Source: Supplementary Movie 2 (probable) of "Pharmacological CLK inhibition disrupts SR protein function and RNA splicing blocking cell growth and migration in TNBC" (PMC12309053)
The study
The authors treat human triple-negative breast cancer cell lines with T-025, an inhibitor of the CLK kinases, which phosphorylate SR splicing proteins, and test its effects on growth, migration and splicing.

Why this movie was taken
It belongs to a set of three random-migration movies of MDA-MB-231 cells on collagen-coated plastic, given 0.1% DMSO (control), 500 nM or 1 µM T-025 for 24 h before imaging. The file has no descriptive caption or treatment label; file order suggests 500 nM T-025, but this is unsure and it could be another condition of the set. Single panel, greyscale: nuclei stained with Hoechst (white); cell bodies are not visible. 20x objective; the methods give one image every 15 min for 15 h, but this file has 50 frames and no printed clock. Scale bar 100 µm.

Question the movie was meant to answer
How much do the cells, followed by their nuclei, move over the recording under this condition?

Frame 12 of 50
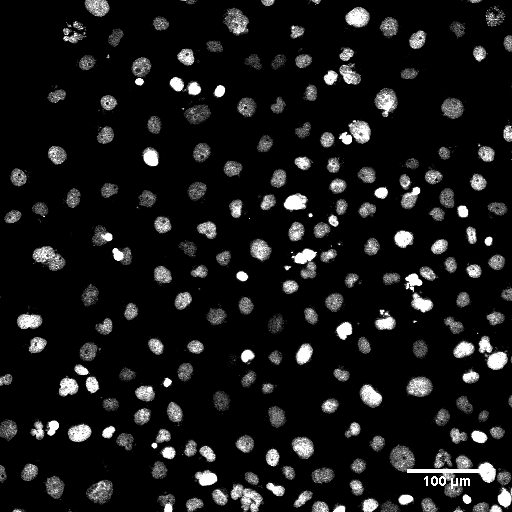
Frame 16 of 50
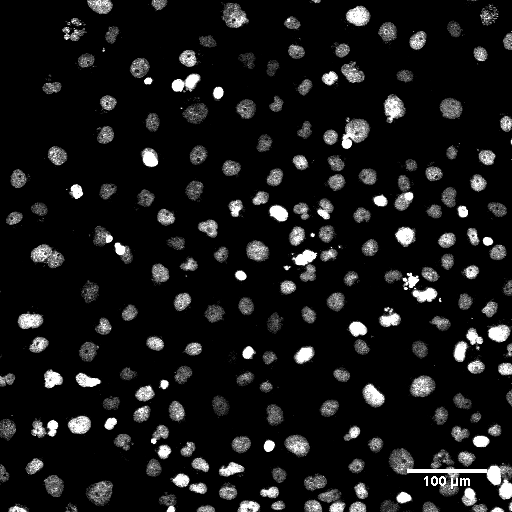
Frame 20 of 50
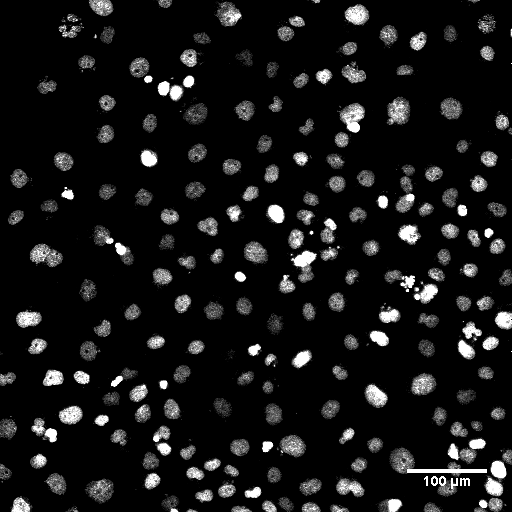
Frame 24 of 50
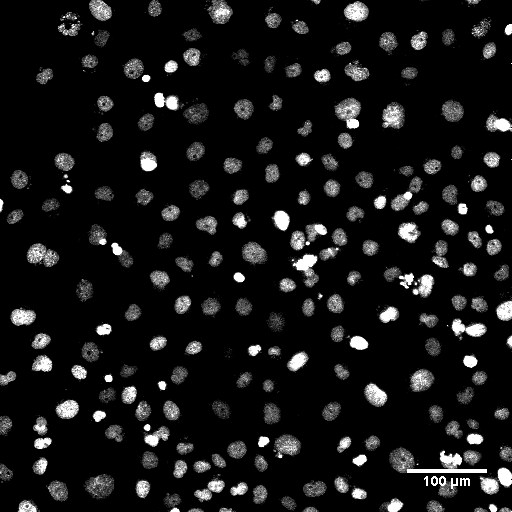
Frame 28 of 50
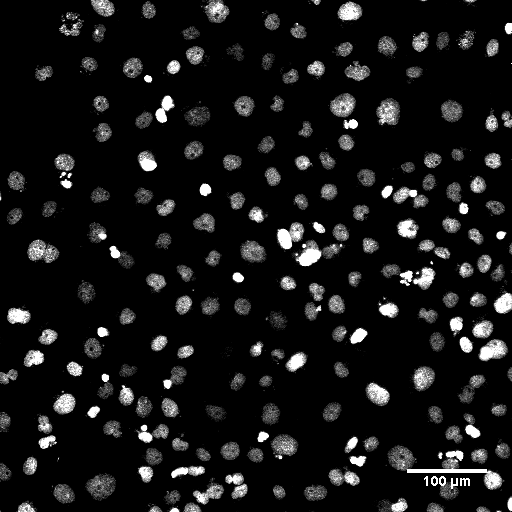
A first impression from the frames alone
A nucleus keeps a cluster of condensed beads beside it, the beads fade over hours, and the nucleus becomes bowl-shaped around a dark space: possible engulfment and digestion of apoptotic bodies by a tumour cell. Seen: by frame 9 a small group of bright beads lies against this nucleus. They stay on the same side through about frame 20, then weaken to faint specks (about frames 22-40). The nucleus dims, and in frames 38-47 it is kidney- or bowl-shaped, with its hollow facing a dark area that holds the last specks. By frame 50 it is a fuller oval again. Known: non-professional phagocytes, including epithelial and carcinoma cells, can take up apoptotic bodies, and a large vacuole can press the host nucleus into a crescent. Inference: the beads are DNA of a dead neighbour taken up and degraded by a living cell. The beads could instead be the cell's own micronuclei, or debris drifting out of focus. The notes treat death here only as an endpoint and do not consider clearance by neighbours.

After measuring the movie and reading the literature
Dead-cell fragments fade beside a living tumour nucleus
In one of seven clusters of DNA fragments examined beside tumour-cell nuclei, the fragments stayed with a living cell and faded over three to four hours, which fits the known clearing of dead neighbours, but this DNA-only movie cannot show that they were swallowed or digested.

What the claim most needs is missing: no membrane or phagosome label, no z-stack, no second labelled population, no inhibitor. Uptake and digestion are therefore untested.

What is seen is one event. A neighbour of the target nucleus condenses in frames 4-5, stretches toward the target in frame 6 and breaks into a rosette in frames 7-9. Beads appear in the gap at frame 7, where there was nothing before. The timing and place make fragments of that neighbour the likely source. Micronuclei are unlikely, since the target did not divide and the beads began about 15 pixels from its centre.

The beads stay with the nucleus as it moves. Their signal falls from 8642 in frame 10 to 811 in frame 23, with no pixel above 60 in frame 24, over three to four hours. The rosette left by the same death stays saturated, so bleaching and display scaling do not explain the loss. The host's edge stays sharp, but beads at another height could still leave focus, and specks do brighten again in frames 28 and 45-46.

This fading is not the rule. Of seven fragment clusters judged real by eye in this movie, one fades clearly (this one), five stay bright as long as they could be followed, including one that rides on a nucleus for 27 frames, and one is lost against a nucleus. MOESM10 gave no case among three tracks; MOESM8 moves too fast for the tracker.

The nuclear shape is weaker evidence. In 11 of 11 measured frames from 35 to 47 the hollow faces the specks, and both swing together. Yet the nucleus was dumbbell-shaped before any bead came, had its main notch on the far side in 5 of 11 earlier frames, and 19-39% of nuclei are as indented. Its dimming is less than the field's, and the 'dark space' is clipped background.

I hold that the beads came from a dead neighbour (0.85), were perhaps taken up (0.5), and faded perhaps by degradation (0.4); a vacuole bending the nucleus is unproven (0.25).

The source paper uses these movies for migration and nuclei counts; Figs 2 and 3 and Supplementary Figs 1 and 2 show no clearance. The biology is known: cancer cells engulf dead neighbours and host nuclei become crescents, and breast tumour cells degrade engulfed neighbours in about seven hours. What is left as new is one unlabelled example, probably under T-025, with no evidence that the drug matters.

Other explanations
1. Fragments on the cell surface that lose DNA or dye without uptake (0.25). For: no membrane marker. Against: the rosette in the same medium stays saturated, and hollow and specks move together. 2. Beads shift out of focus while attached (0.25). For: rebrightening in f28 and f45-46, gradual brightening on arrival in f7-10, black level clipped so blur wings are hidden. Against, weakly: the host edge keeps its sharpness, but beads can lie at another height. 3. The cell's own micronuclei or blebs (0.05). For: Fig. 3F plots more aneuploid cells under T-025. Against: this nucleus does not divide in f1-10, and beads first appear about 15 px (about 18 um) from its centre, beside a dying cell. 4. Bleaching or display scaling: excluded as main cause by the rosette and the 5 of 7 persistent clusters. 5. For the bowl shape only: ordinary reshaping of an already lobed nucleus (0.6), since 19-39% of nuclei are as indented and its notch faced both ways earlier.

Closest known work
Nearest, opened: PMC6695441, non-professional phagocytosis by 21 normal cell lines; says cancer cells engulf dead homotypic neighbours and uses a host nucleus pressed into a crescent as a counting criterion. Same: living non-phagocyte, dead neighbour, crescent nucleus. Differs: whole cells, two dyes. Also opened in part: PMC9632905, senescent breast tumour cells (MCF-7, 4226) engulf neighbours and degrade them in about 7 h by live imaging; differs in whole prey, doxorubicin, labelled cells. PMC3022573, mammary epithelial cells engulf apoptotic cells through MerTK. PMC2360754, apoptotic-body DNA passes to neighbours by phagocytosis. Listings only, not opened: PMC10669708 (empty vacuole persists for hours after engulfment), PMC3324561 and PMC3596287 (corpse DNA digested in phagolysosomes, DNase II), PMC5991599 (T-025 induces cell death). Left as new: one unlabelled example in MDA-MB-231, probably under a CLK inhibitor; no such report was found in ten searches.

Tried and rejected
Rigid turning of beads with nucleus: overall correlation of axis and bead angle 0.90, but both are slow drifts and the step-to-step correlation is 0.26 (p 0.09), so not claimed. First track table (63 tracks here, 48 in MOESM10, output truncated, 1 in MOESM8) mixes lobes and compact dead nuclei, so no rate is quoted from it. Eight candidates viewed from it gave no clear second case; one bead sat in a nuclear notch without fading, x360,y62 f26-50. The stricter multi-bead search still caught non-fragments, so the 7 were chosen by eye. Nuclear dimming and 'dark space' rejected as evidence. One literature search was refused for quota.

